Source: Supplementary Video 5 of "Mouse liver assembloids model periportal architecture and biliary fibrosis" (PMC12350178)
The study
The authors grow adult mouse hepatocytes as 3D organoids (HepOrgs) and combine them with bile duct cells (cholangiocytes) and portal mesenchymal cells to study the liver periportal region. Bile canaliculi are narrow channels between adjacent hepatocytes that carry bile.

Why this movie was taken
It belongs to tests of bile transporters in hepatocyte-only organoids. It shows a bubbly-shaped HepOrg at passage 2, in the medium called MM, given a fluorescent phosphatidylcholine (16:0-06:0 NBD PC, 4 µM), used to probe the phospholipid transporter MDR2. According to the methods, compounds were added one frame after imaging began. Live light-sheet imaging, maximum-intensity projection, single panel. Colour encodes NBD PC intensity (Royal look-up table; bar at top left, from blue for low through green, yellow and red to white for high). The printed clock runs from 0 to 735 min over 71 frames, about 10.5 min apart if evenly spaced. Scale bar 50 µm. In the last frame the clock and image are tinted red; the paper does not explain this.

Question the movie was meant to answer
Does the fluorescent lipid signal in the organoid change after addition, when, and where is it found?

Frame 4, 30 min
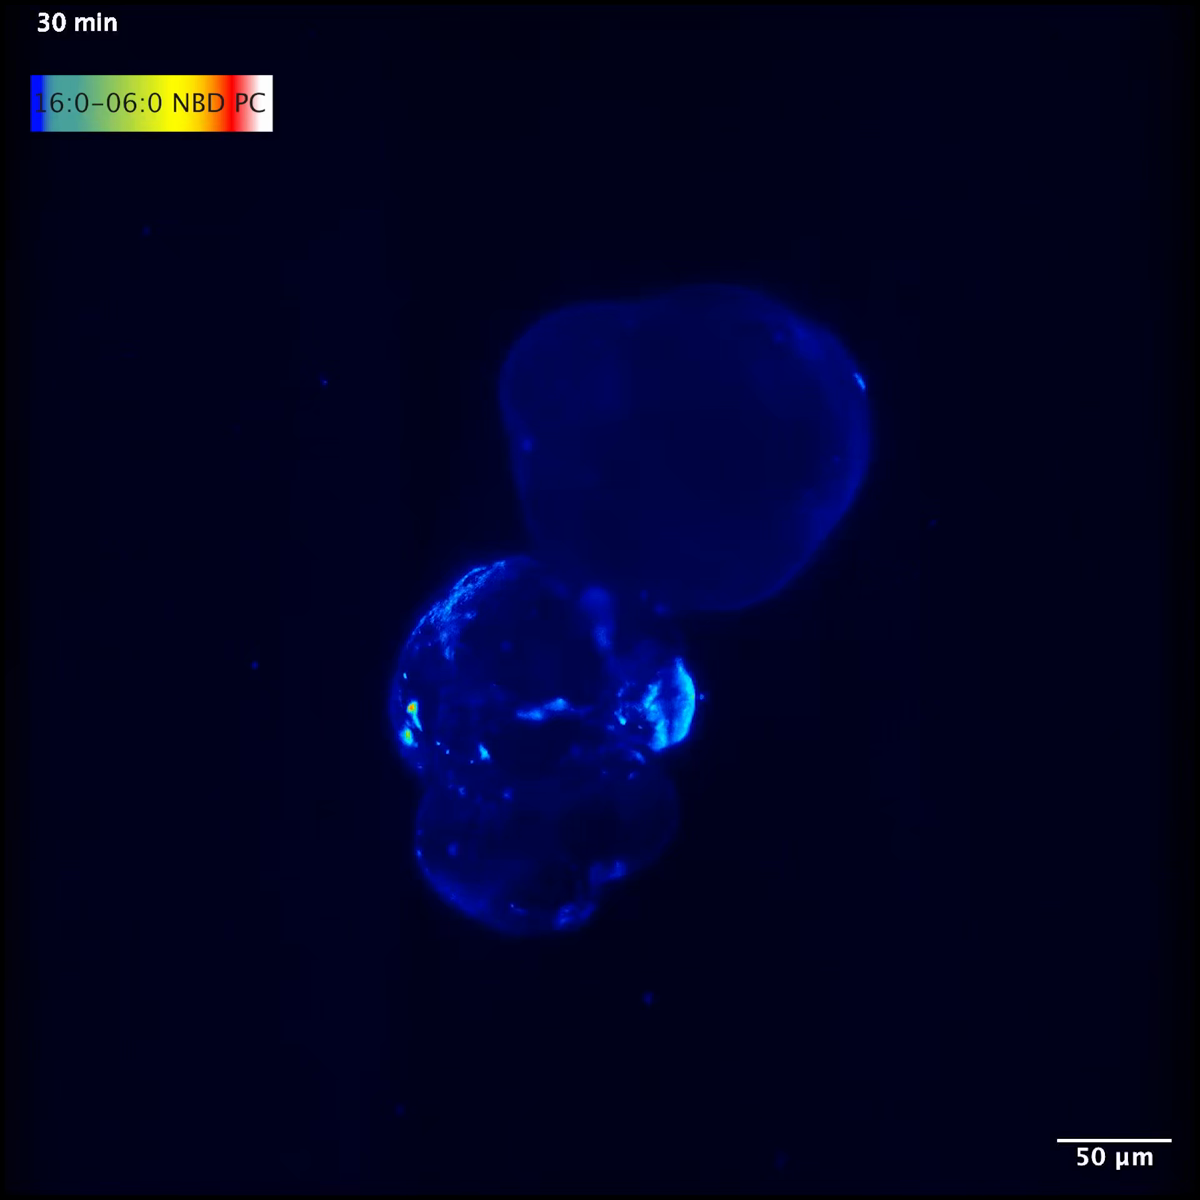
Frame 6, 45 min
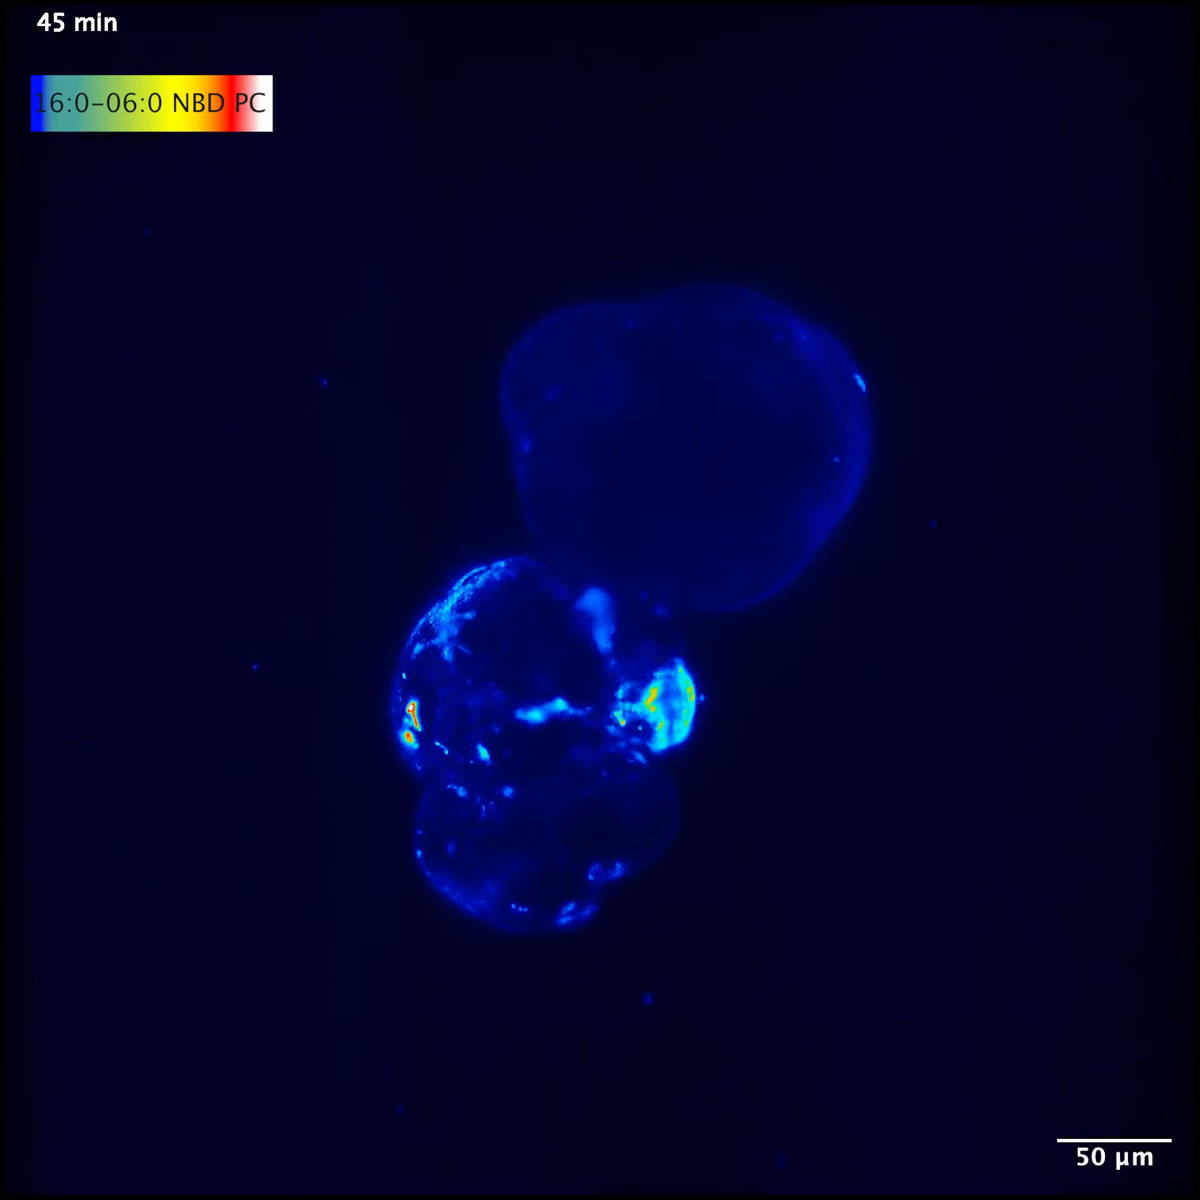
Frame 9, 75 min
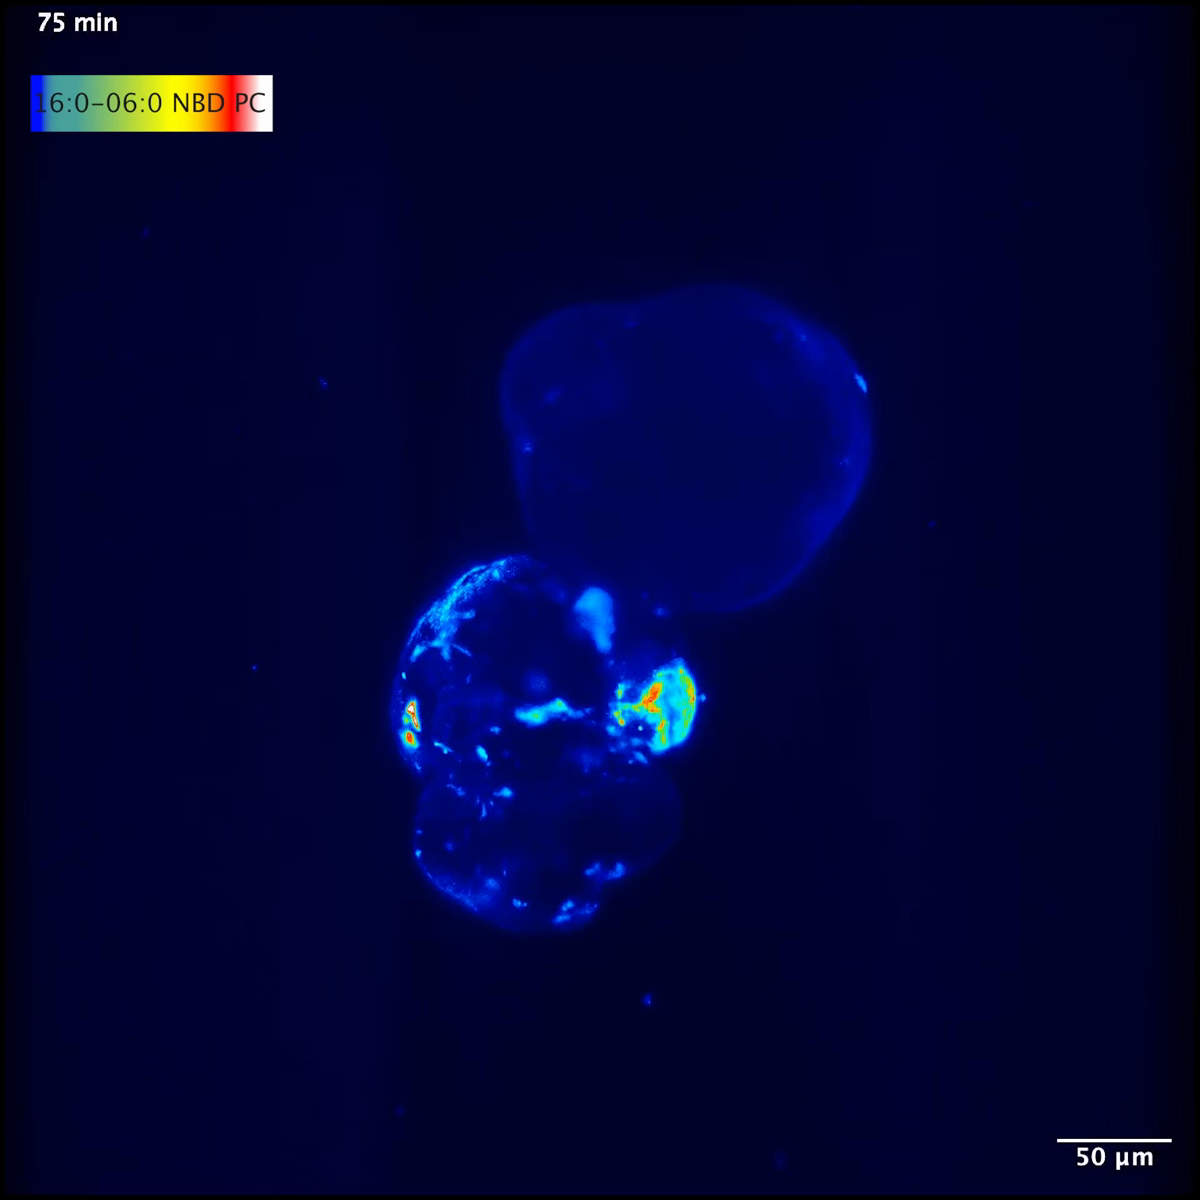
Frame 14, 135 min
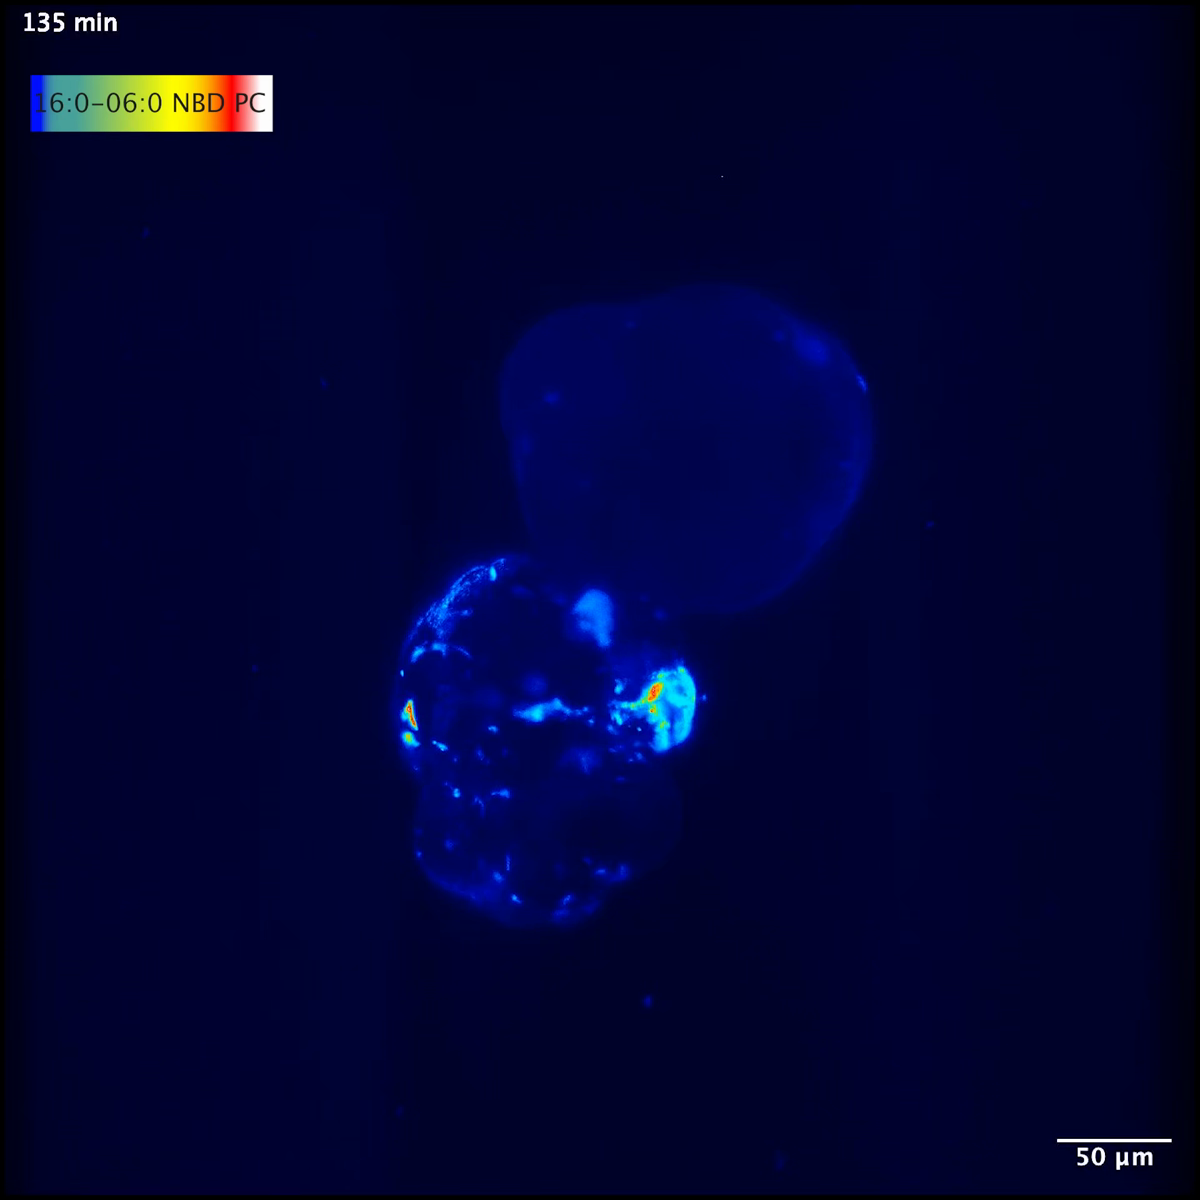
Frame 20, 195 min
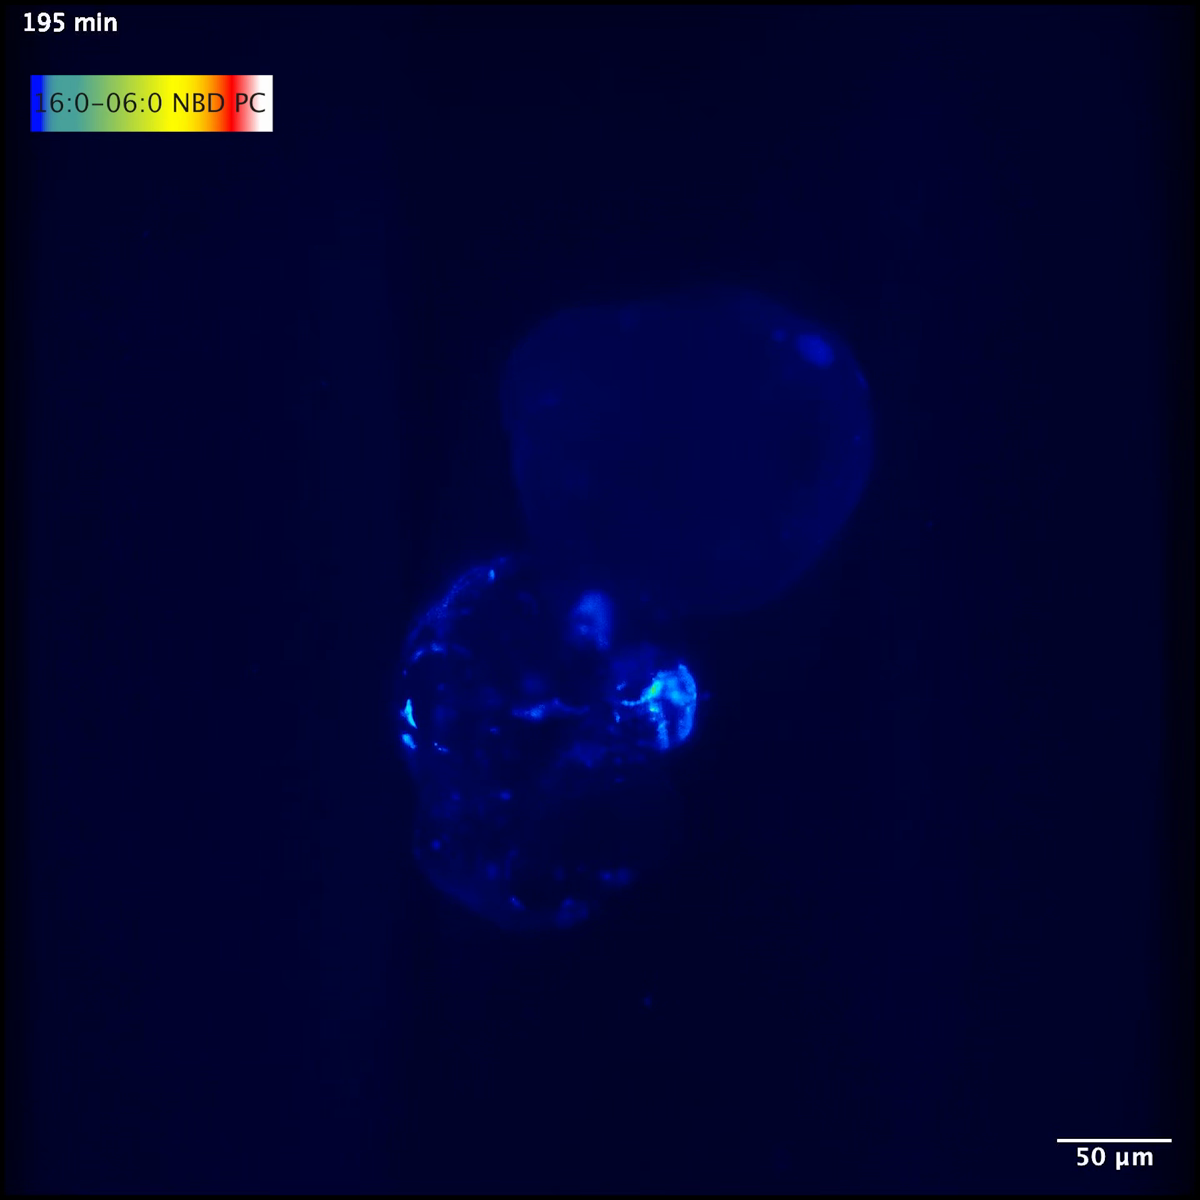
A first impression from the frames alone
Detached specks outside the tissue gain and lose NBD PC signal on roughly the same schedule as the hepatocytes. Seen: a speck about 25-30 µm below the lumpy lobe becomes visible by 30 min, stays in place through the peak, fades through 165-195 min and is lost by about 210 min; a fainter speck beside the smooth lobe appears by 30 min and is hard to see after about 105 min. The notes ignored these. Inference: if they are acellular lipid aggregates, debris or matrix-bound particles, they act as an accidental internal control. Loss of signal there in parallel with the cells would not need MDR2, living-cell efflux or intracellular phospholipase, and would shift weight toward bleaching, breakdown of the probe in the medium, or exchange of intact probe onto something else such as a serum carrier. They are dim and could be detached live cells or membrane fragments.

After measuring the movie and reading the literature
Specks outside the organoid fade alongside it
In one movie, all seven clear specks lying outside a mouse liver organoid took up and lost a fluorescent lipid on roughly the same schedule as the tissue, so its fading cannot by itself be read as bile transport; why it fades is untested.

Hepatocyte organoids given a short-chain fluorescent phosphatidylcholine light up and then fade. The authors use the early lighting as evidence of transport into canaliculi by MDR2. The first reader noticed specks outside the tissue that seemed to do the same.

The cause of the fading could not be tested: the paper shows no cell-free well or exposure control that I could find, and no other movie opened uses this probe.

What is seen is firm. Seven clear specks, not two, lie in the gel around the organoid. All seven are dark before the dye and peak at 18-88 units, against a largest value of 4.6 at 150 random positions. They are 2-5 um wide and stay in place. All seven fall below half of peak by 113-175 min; five tissue regions do so at 155-196 min. The averaged speck curve nearly overlies the lower lobe. The main speck is not gone at 210 min but stays above noise to about 330 min.

The match is not perfect. Three of seven specks fade earlier than any of the five regions, specks decay faster than the bulge, and the smooth lobe keeps more than half its signal.

The specks are probably lipid-binding debris. The published DNA and actin panel is black outside the organoid, and brightfield shows no cell at the main speck, but these images are small. In a reviewer-only still of an Mdr2-knockout culture, detached material also takes up the dye, so labelling need not involve MDR2.

Why they fade is inference. This lipid hops between vesicles within minutes (PMC5460167), so a passive particle should report intact lipid around it. Open background stays nearly flat while specks and hepatocytes empty. That could mean the probe is converted to a water-soluble fluorescent product, but only if the product happens to be about as bright; and early on the specks fill faster than the background, which a simple equilibrium does not predict.

Bleaching is a serious rival. It would strike cells and debris alike, and a reservoir outside the light sheet could hold the background constant. Against it, exchange should refill exposed probe, and one late spot brightens under the same light, though its dye is unknown.

One limit on the reader's inference: parallel loss shows that fading need not involve efflux or enzymes where signal is lost. It does not clear living cells, which could consume the shared pool.

Two specks are visible but unmarked in Extended Data Fig. 6d, and the decay is not plotted. The finding is a caution about the late part of one movie. It does not contradict the early canalicular labelling.

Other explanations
1. Photobleaching dominates (about 35%).
- For: it acts on cells and debris alike; 6 of 7 specks have similar late half-times (38-55 min); NBD bleaching is known and varies by place in cells (PMC6271172).
- Against: background hardly falls, though an unlit reservoir could refill it. Fast exchange should refill exposed leaflets between frames, though not inner leaflets or solid aggregates. Specks C and E hold a plateau to about 135 min. A lower-lobe punctum rises late from 58 to 186 under the same light, fluorophore unknown.
- No exposure control exists, so it is not excluded.

2. Live cells or fragments with their own uptake and hydrolysis (about 12%).
- For: in the Mdr2-KO still, labelled fragments sit near an actin-positive one.
- Against: 2-5 um size, no visible DNA or actin in the published panel. The panel is small and its contrast unknown, so anucleate fragments are not excluded.

3. Probe aggregates dissolving (about 10%).
- For: they appear with the dye; A and F peak early, at 45 min.
- Against: all brighten between 15 min and a peak at 45-120 min rather than arriving bright and only shrinking.

4. Compression or display artefact (about 3%). Rejected by null positions and seven separate sites. It may explain the abrupt loss of the dimmest specks, such as F.

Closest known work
- PMC5460167 (opened, passages; nearest). C6-NBD-PC moves spontaneously between pure lipid vesicles, reaching equilibrium in about 3.8 min. Same probe class and passive partition; no cells, matrix or loss phase.
- PMC12350178 (source, opened). Same movie. Uses the early frames as evidence of MDR2 transport; does not treat the specks or the decay.
- PMC6271172 (opened, passages). Bleaching kinetics of probes including C6-NBD lipids in HeLa, citing more than tenfold variation for NBD-cholesterol. Supports the bleaching rival; no acellular specks.
- PMC10003010 (opened, passages). In vitro ABCB4 assay in MDCKII cells; the passages found do not use NBD-PC.
- PMC8233136, PMC12612896 (search abstracts only, not opened). ABCB4 ATPase with PC and bile acids; lipid transfer between liposomes.

What is left as new. Only that, in this one movie, 7 specks outside the tissue show a loss phase similar to the hepatocytes. Passive labelling of lipid-like material by this probe is known. Five searches found no use of debris as such a control, which is a limited search.

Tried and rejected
- Noise or codec artefact. Rejected with 150 null positions.
- Drift or focus loss. Specks stay put and all seven fall at separate places.
- Larger specks lose signal later. Suggestive from the FWHM and half times in a check (Spearman by hand about 0.6, n = 7), not significant.
- Matching specks to brightfield dots. By eye, no clear match; the image is low resolution.
- Specks in CLF and CMFDA. Most candidates lay in or near tissue or other debris, and the clipped display prevents a test. In 5-CFDA the mask failed.
- Absolute intensity from the colour bar. Not attempted: bar colours do not match the image colours in the blue-cyan range.
- Background as proof against bleaching. Dropped: a reservoir outside the light sheet, or an offset, could keep it flat.

